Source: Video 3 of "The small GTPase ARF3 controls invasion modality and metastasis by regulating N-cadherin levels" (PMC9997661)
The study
The authors deplete or overexpress ARF GTPases (regulators of membrane trafficking) and their partners in PC3 human prostate cancer cells, and test how this affects cell shape, migration and invasion, in 2D and in 3D extracellular matrix (ECM).

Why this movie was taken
It is an example from the 2D migration assay. PC3 cells were plated as a monolayer on a plate coated with dilute Matrigel, scratched with a wound-making tool, washed and covered with medium, without the ECM overlay used in the invasion assays. The cells in this experiment express mNeonGreen and either a control (scramble) or an ARF1 shRNA; the caption does not say which is shown. Single-panel phase contrast with no fluorescence shown, from an IncuCyte live imager (10x objective according to the paper's similar assays). The caption says one frame per hour for 28 h, played at 7 frames/s; the file has 31 frames, so the exact time of each frame is unsure. No clock or scale bar is visible in the frames supplied.

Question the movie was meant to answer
Do cells at the wound edges move into the gap, and if so, in what manner and how far over the recording?

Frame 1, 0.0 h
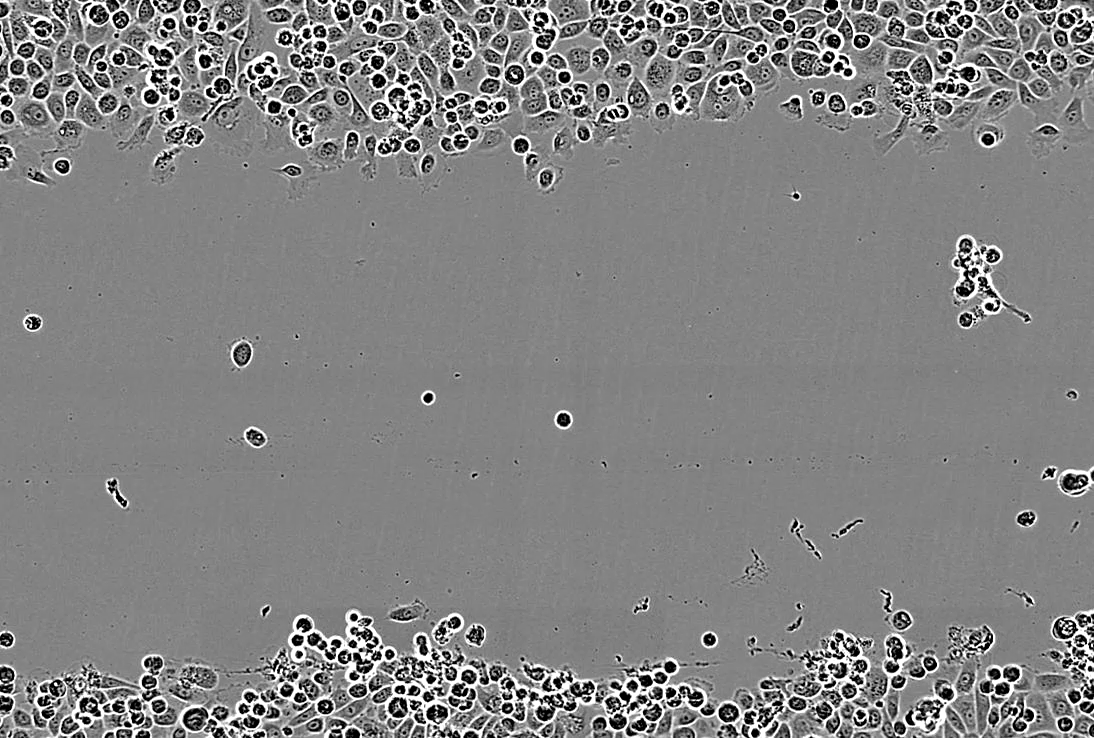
A PC3 monolayer has just lost its neighbours along a strip, and the cells on both borders now face open, dilute-Matrigel-coated substrate. PC3 cells are metastatic prostate carcinoma cells with loose, variable cell–cell contacts, so they may advance as a sheet, as loose streams or as single cells. In migrating cells generally, free space releases contact inhibition: Rac and Arp2/3-driven actin pushes out a lamellipodium, integrins grip the matrix, and myosin pulls the rear along. ARF GTPases support this by recruiting coats and effectors to membranes. ARF1 acts chiefly at the Golgi, with reported roles in adhesion and Rac signalling, so its depletion could alter protrusion or adhesion turnover; whether this well is depleted or control is not stated.

The two borders start in different states. Along the upper one, many cells are flat and attached, and several already extend thin, ragged lamellae into the gap, so they have probably begun to respond. The lower border is crowded with rounded, phase-bright cells and debris, probably cells damaged or loosened by the tool, though some could be dividing or simply piled up. The gap is nearly empty, with only a few stranded cells, mostly rounded, and cell remnants. Migration itself cannot be judged from one frame.

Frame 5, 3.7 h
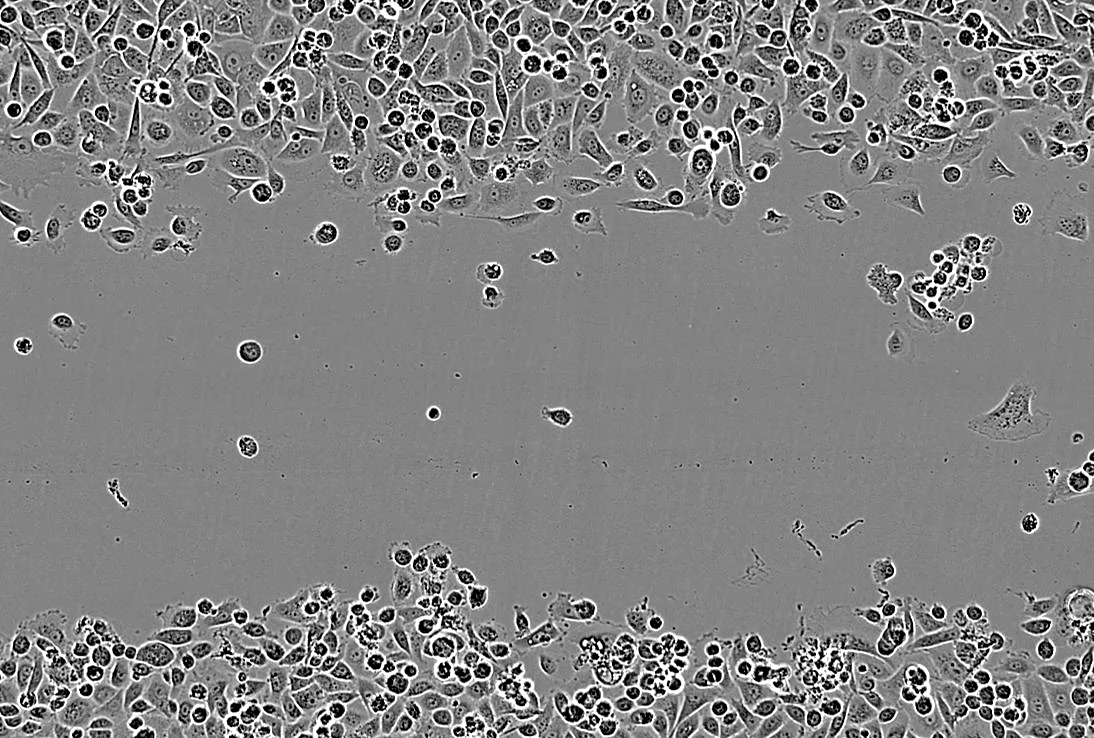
Both borders are now migrating into the gap, as loose streams and detached cells rather than one cohesive sheet. Along the upper border, spindle-shaped and fan-shaped cells lead, some breaking free ahead of the rest. Behind them the cells have flattened and elongated with small spaces between them, which suggests they are dispersing by crawling and spreading. Within a few hours, division could add little to this advance.

The lower border also advances, most strongly where a knot of cells forms a bulge fronted by flat lamellae. Rounded cells move forward with it, probably partly as passengers on spread cells beneath, so the earlier suspicion of widespread damage there now looks overstated.

Free space alone does not make a cell migrate: several isolated round cells stay put, perhaps dying or poorly attached. Yet the stranded cluster has released flattened cells, and a large, broadly spread cell that entered from the side is crawling alone within the gap, so PC3 cells here can move without neighbours, presumably by actin-driven protrusion and adhesion turnover.

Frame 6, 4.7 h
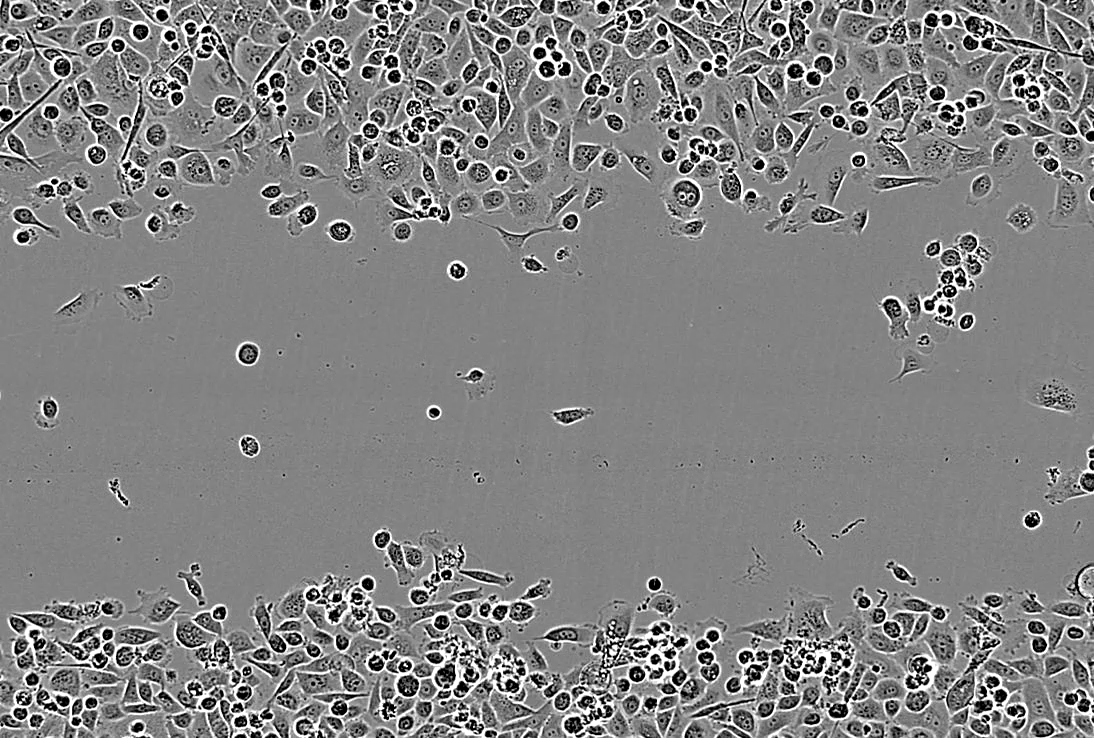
The lower border is loosening into individual crawling cells, and its front gains only a little ground this hour. The knot that formed the bulge has opened out: spindle-shaped cells now fan sideways from it, and others nearby have flattened or pushed out broad lamellae. Some of its rounded cells were therefore probably living cells still respreading, rather than mainly passengers as I suggested earlier. A few cells also sit just ahead of the border, so weak cell–cell cohesion seems to favour dispersal over a shared advance.

Inside the gap, lone cells move without a common direction. The large spread cell has shifted sideways and swung round: its lamella, which faced the lower border, is now a very thin sheet facing the upper border, with the cell's rear edge on the opposite side. A central cell has likewise swapped a blunt protrusion on one side for an extended tip on the other. Both changes are consistent with Rac-driven protrusion switching sides. Three round cells still have not spread, so they may be dying or poorly attached.

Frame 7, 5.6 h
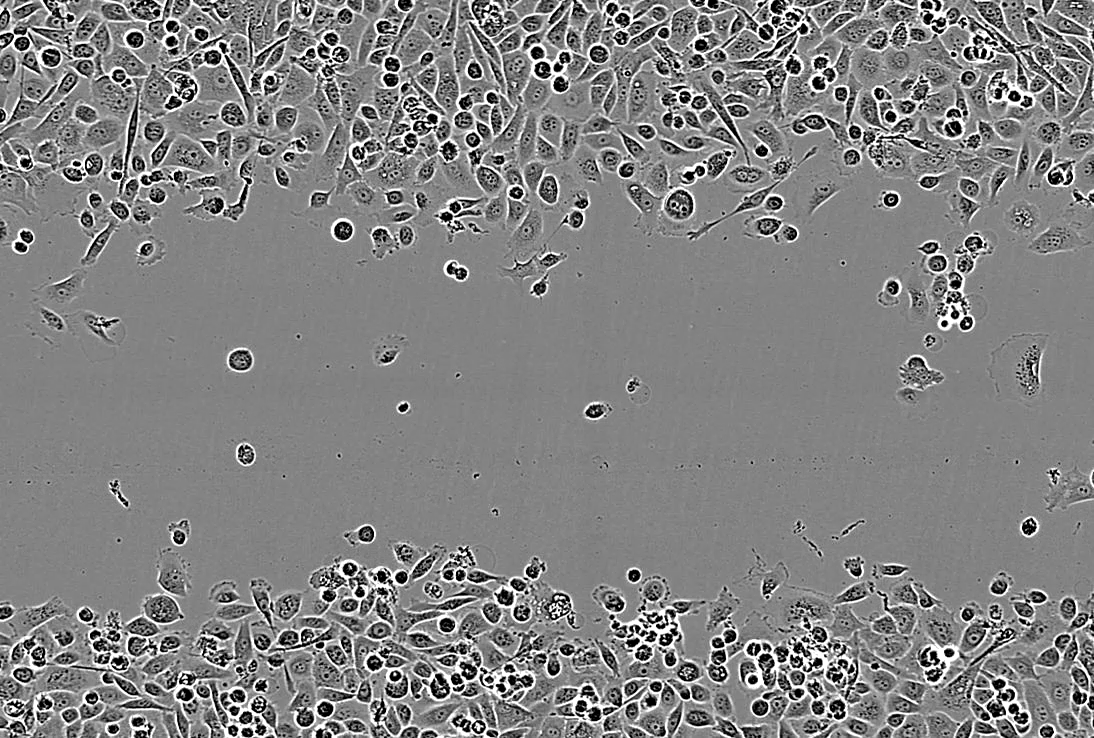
The cells keep dispersing by cycles of protrusion and retraction, so both fronts gain only modest, uneven ground. From the upper border, a flat cell and a spindle-shaped one now trail toward two scouts in the gap, while a branched group farther along has pushed forward. At the lower border, a rounded cell ahead of the former knot has grown a ruffled protrusion to one side, supporting the idea that some round cells are alive and polarising.

The large lone cell has doubled back along the gap and turned again, its broad lamella now leading sideways ahead of the nucleus. It has thus pointed its lamella in three different directions in three hourly views, so it rebuilds its front readily but does not hold a heading. The central crawler has instead contracted its long tip into a compact oval, probably through myosin pulling on weakened adhesions.

A round cell near the upper border is now a doublet, perhaps a recent division. A shrunken cell with a clear membrane blister is probably dying, and the smallest round cell shifted without spreading, suggesting poor attachment and passive drift.

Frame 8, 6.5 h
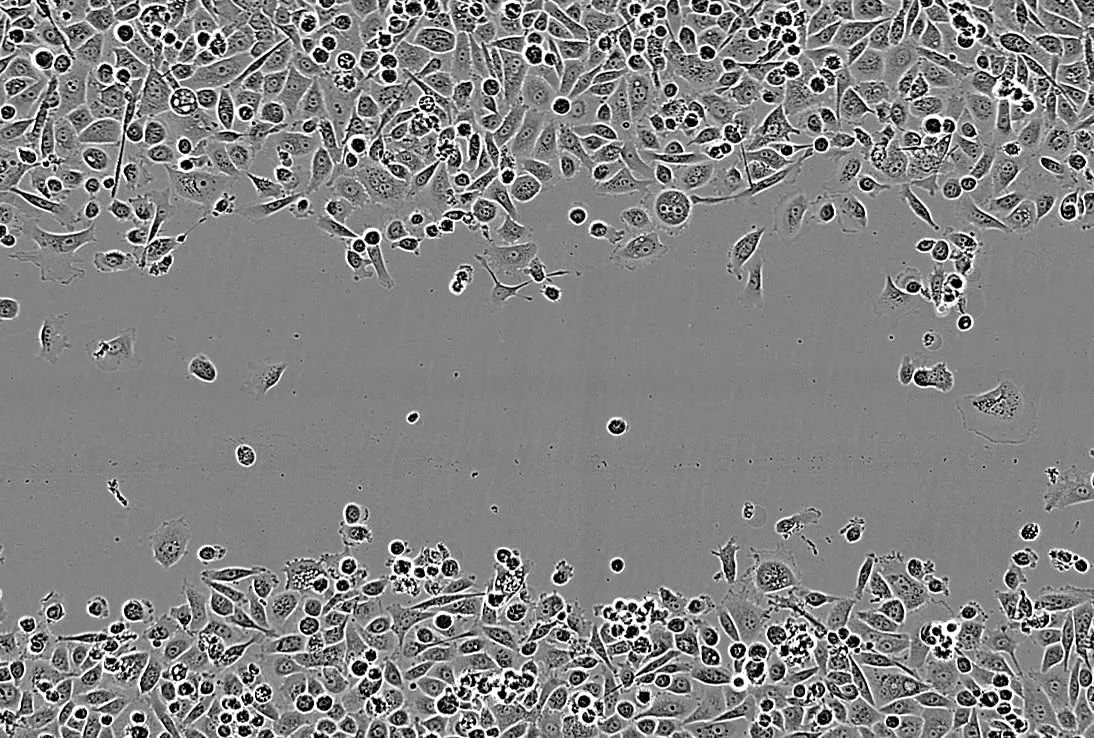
Cells from both borders keep escaping into the gap, with the lower front now catching up through individual crawlers. A narrow cell has detached from it and leads with a flat lamella, while a large cell behind has spread a broad one toward the gap. That polarity suggests active actin-driven crawling; nearby round clumps have barely advanced. Another escaping cell has reached a streak of cell remnants, which now appears gathered against its edge, perhaps pulled in by adhesion and retraction. At the upper border, two flat cells have moved out in tandem, and the branched group has grown long, thin processes.

One of the three inert round cells has woken up: after slowly enlarging in place, it has flattened into an oval and crawled off its spot. It was therefore alive and only slow to attach, and I was too ready to call such cells dying. The other two still have not spread.

The large lone cell has turned toward the lower border, its lamella leading and nucleus behind. The central crawler has rounded further after modest movement, so it has paused or is losing adhesion. The blistered cell has left its place and a similar one sits near the lower border, consistent with a detached, drifting dying cell. The doublet has not respread, which weakens my suggestion of recent division.

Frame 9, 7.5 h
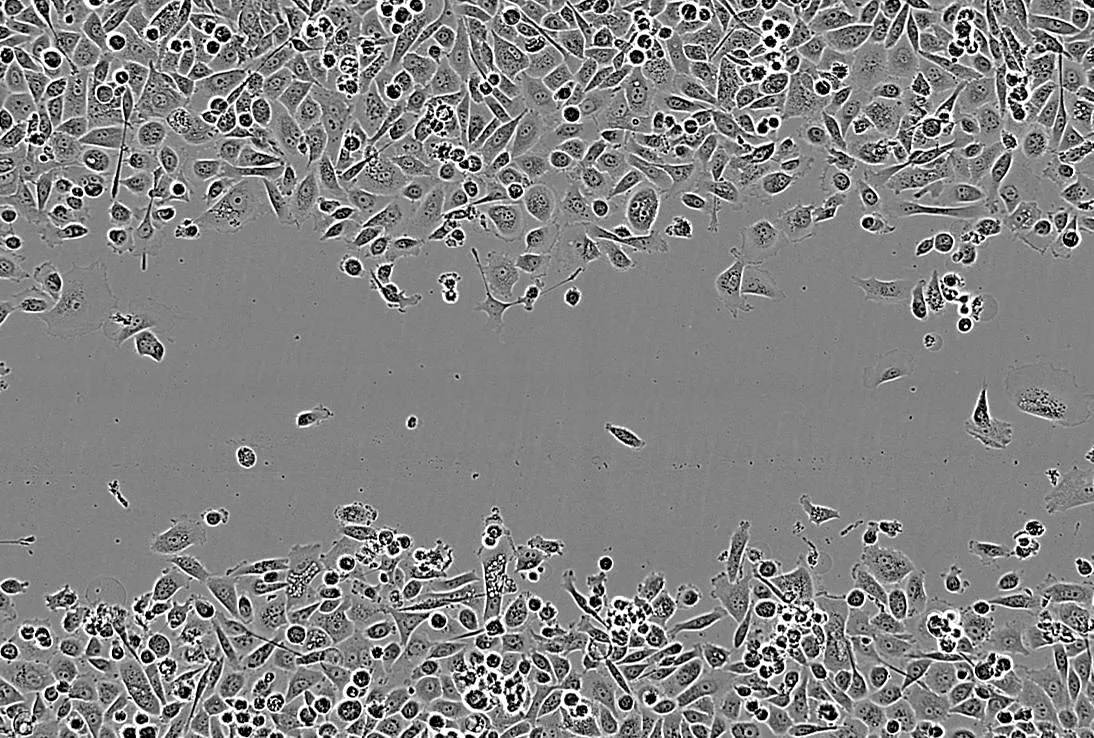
The PC3 cells keep closing in as dispersed crawlers, and lone cells in the gap switch readily between compact and polarised states. The central cell has gone from round to spindle-shaped with little net travel, so it had paused rather than lost adhesion for good.

Below the upper border, a touching pair appears to have separated: one cell now spreads a broad lamella, while the other carries a wide front toward the lower border and a narrow tail. Contact inhibition of locomotion could drive this, though hourly frames cannot establish it. The large lone cell has moved sideways instead of continuing toward the lower border, so its heading is not persistent.

Along the lower border, the narrow escaping cell has lengthened, and flatter cells now fill in behind it. Another escapee has moved on from the cell remnants, so any attachment to them was brief. Two round cells in the gap remain unspread, and a new membrane blister marks a clump at the lower border, so some cells are probably dying.

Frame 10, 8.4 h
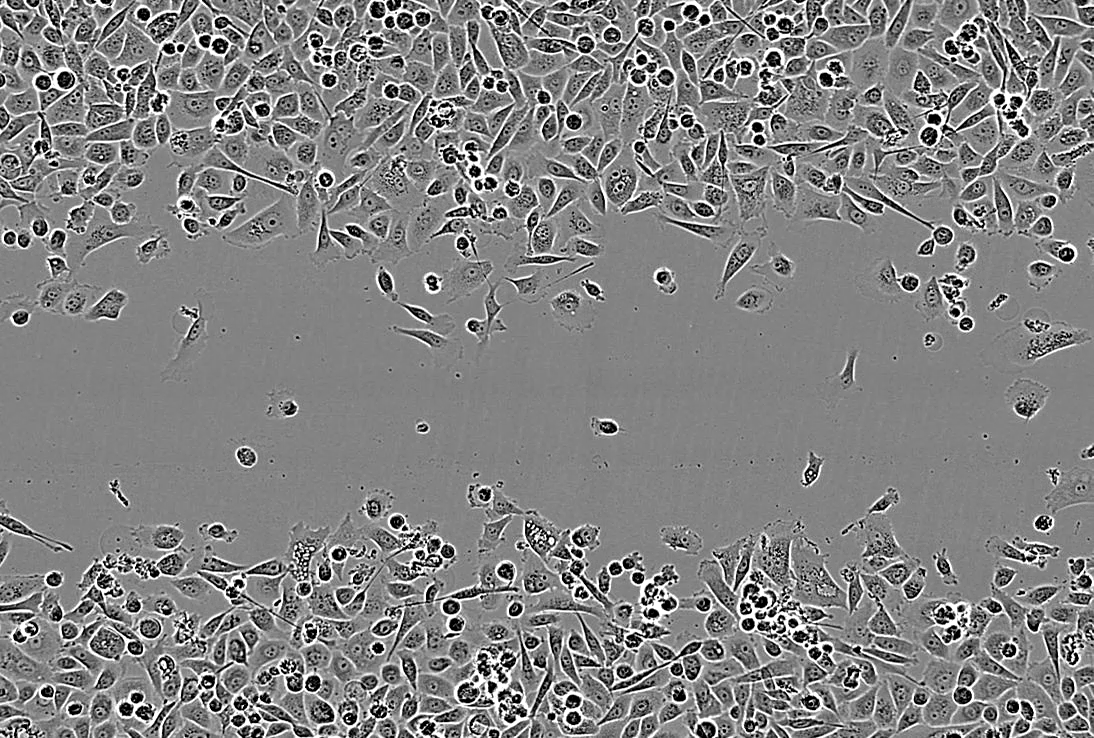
The lower front is now advancing partly as a local group. Where lone escapees led an hour ago, several neighbouring cells have spread broad, ragged lamellae side by side into the gap, probably by Arp2/3-driven actin growth on new adhesions. Their edges have reached cell remnants that lay ahead, while the rounded clump behind has moved forward less, so flat cells do the advancing here. This qualifies my picture of purely individual escape, although the cells remain loosely joined and others still leave singly.

One escapee has crawled deeper into the gap, with a narrowed body. Opposite it, a scout has extended a lamella toward the lower border and drawn out a tail, showing clear front–rear polarity.

At the upper border, the branched group has broken into separate spindle-shaped and flat cells and withdrawn its longest processes, again suggesting weak cohesion. The central crawler has shortened again with little travel. Two round cells in the gap remain unspread, one drifting slightly.

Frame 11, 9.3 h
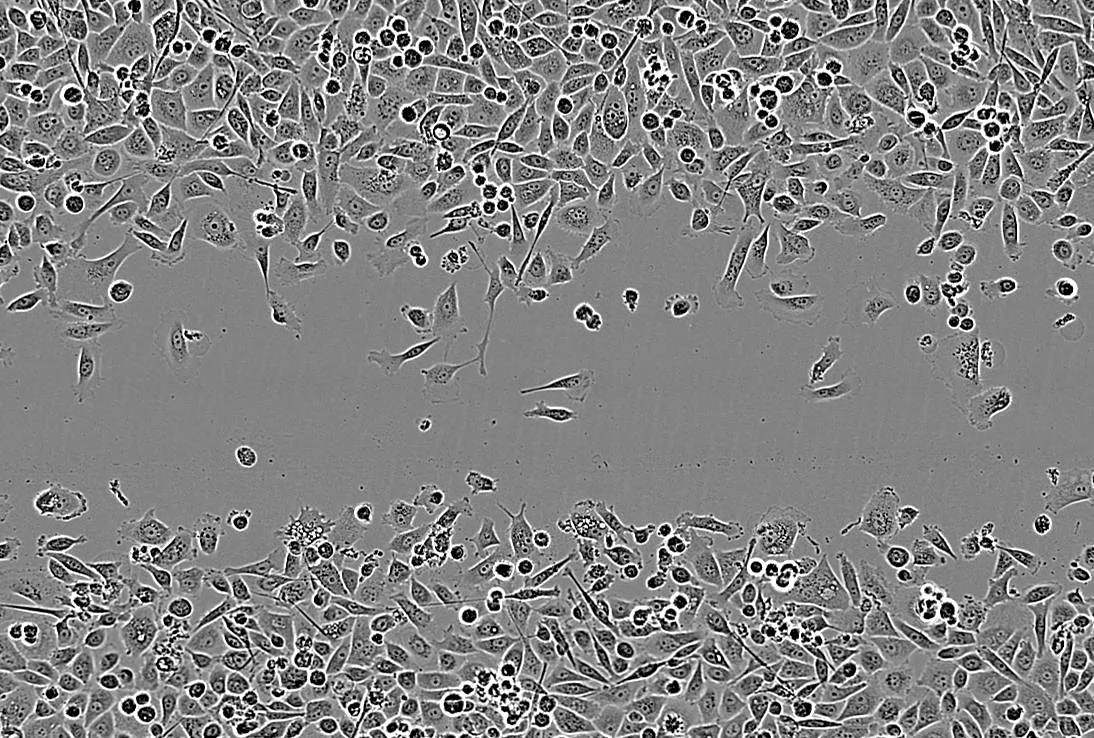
The upper border is now advancing as loose files of cells, while the local group on the lower front has proved short-lived. The upper cells have strung out into the gap behind a spindle-shaped leader on one flank. Farther along, an elongated cell has drawn a thin process toward neighbours ahead, probably a retraction tail or lingering contact. On the lower front, the side-by-side lamellae have separated: one cell keeps a broad lamella ahead while its neighbour lags, so I read too much coordination into that group.

Mid-gap, the lower escapee has left its place, and two cells now touch where the scout was. The escapee has probably crossed to meet it; the scout's lamella and tail have given way to a sideways shape, consistent with contact redirecting protrusion.

The central crawler is now one of two polarised cells side by side, either through division or a newcomer's arrival. A large granular cell has crawled sideways, apparently carrying a blistered remnant at its edge. Two round cells remain unspread.

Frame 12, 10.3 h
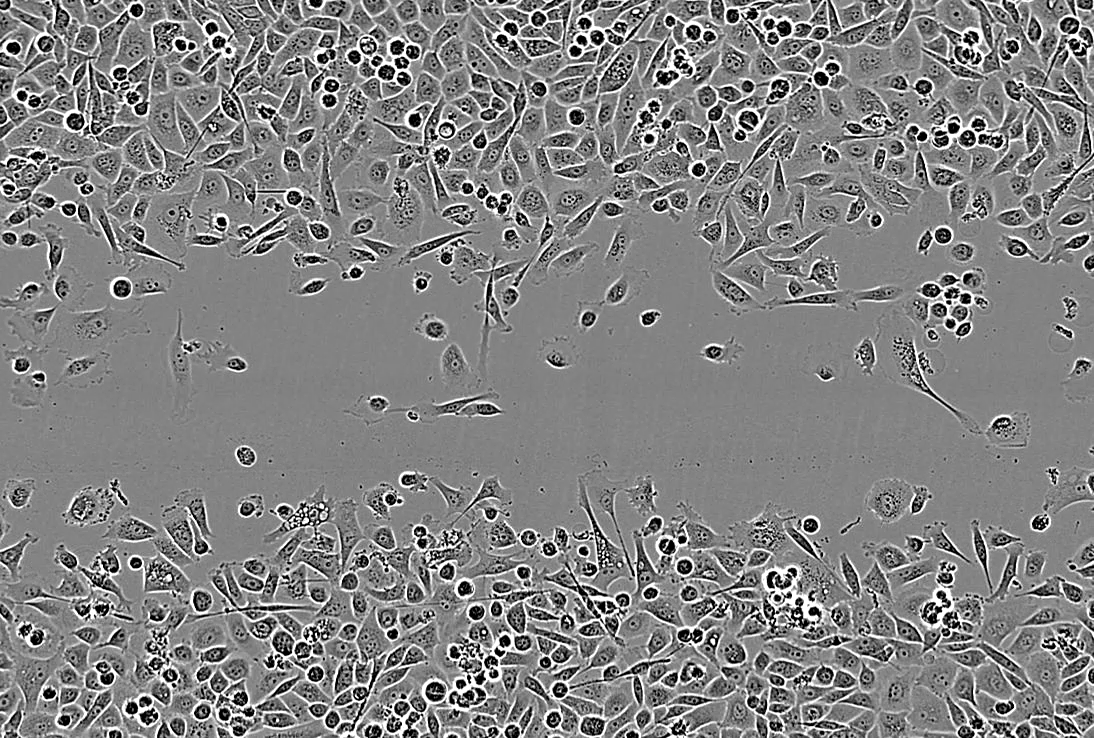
The lower front is reaching into the gap mainly by cell elongation. Beside each other there, a vacuole-rich cell has stretched out a long, tapering extension while its bulky cell body stays behind, and a slimmer cell has a broad lamella in front and a long, thin tail. Probably actin-driven protrusion is outrunning myosin-driven release of rear adhesions, so the edge advances only locally.

The same lag shows in the gap: the large granular cell has crawled away from its neighbour, yet a long tail still reaches it. The blistered remnant has moved with the cell, supporting attachment.

Near the upper border, a round doublet has been replaced by two neighbouring cells with thin lamellae. If these are the same cells, they have respread, perhaps after division.

The side-by-side pair has left its position, and two elongated cells now touch farther along the gap; hourly sampling cannot prove they are the same. One isolated round cell remains unspread and immobile.

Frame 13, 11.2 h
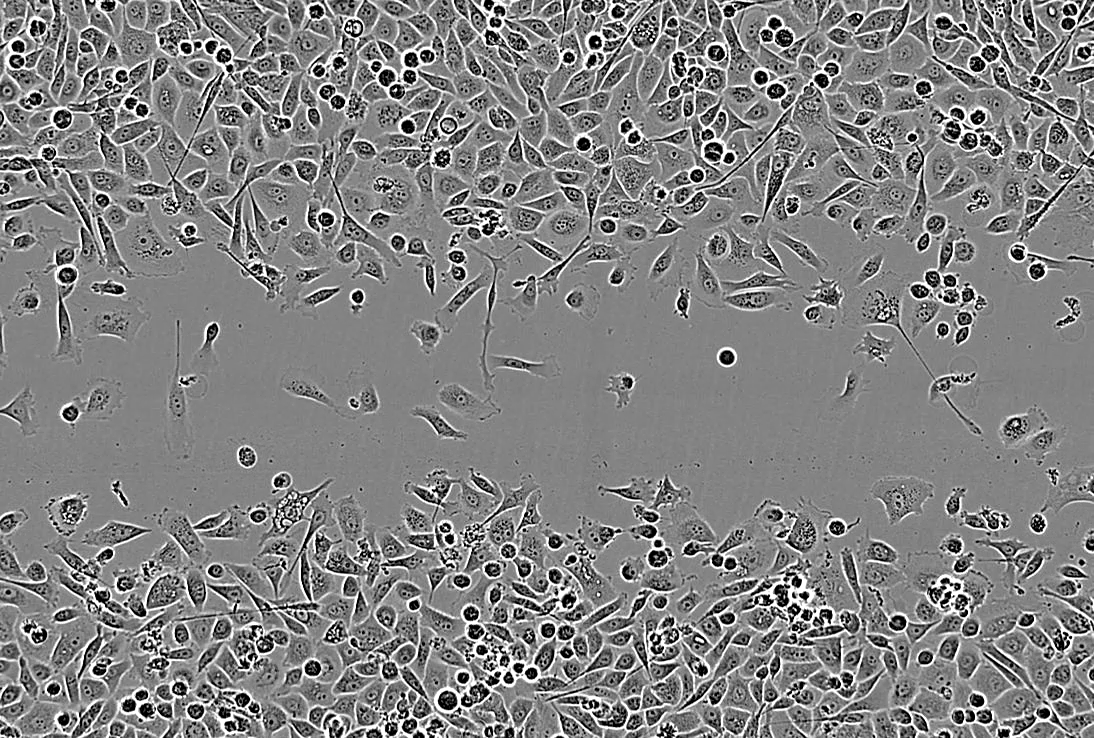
The lower front holds roughly its ground, as its long extensions prove mostly exploratory. The vacuole-rich cell has apparently pulled its tapering extension back toward its body. Its slimmer neighbour has probably freed its tail and turned sideways, leaving a spindle-shaped and a star-shaped cell at the edge. Probably protrusions without firm adhesions are withdrawn by myosin, so reach does not become advance.

The large granular cell has crawled farther toward the upper border, stretching its tail even longer. The tail's end no longer touches the neighbour, so it is probably anchored to the matrix by adhesions that fail to release. The blistered remnant now lies along the tail, correcting my view that it travels with the cell body. That neighbour is now two cells, through division or a newcomer's arrival.

In the gap, the touching elongated pair has apparently parted, and a ragged crawler has probably rounded into a smooth, bright sphere in place, most likely entering mitosis, although detachment is possible.

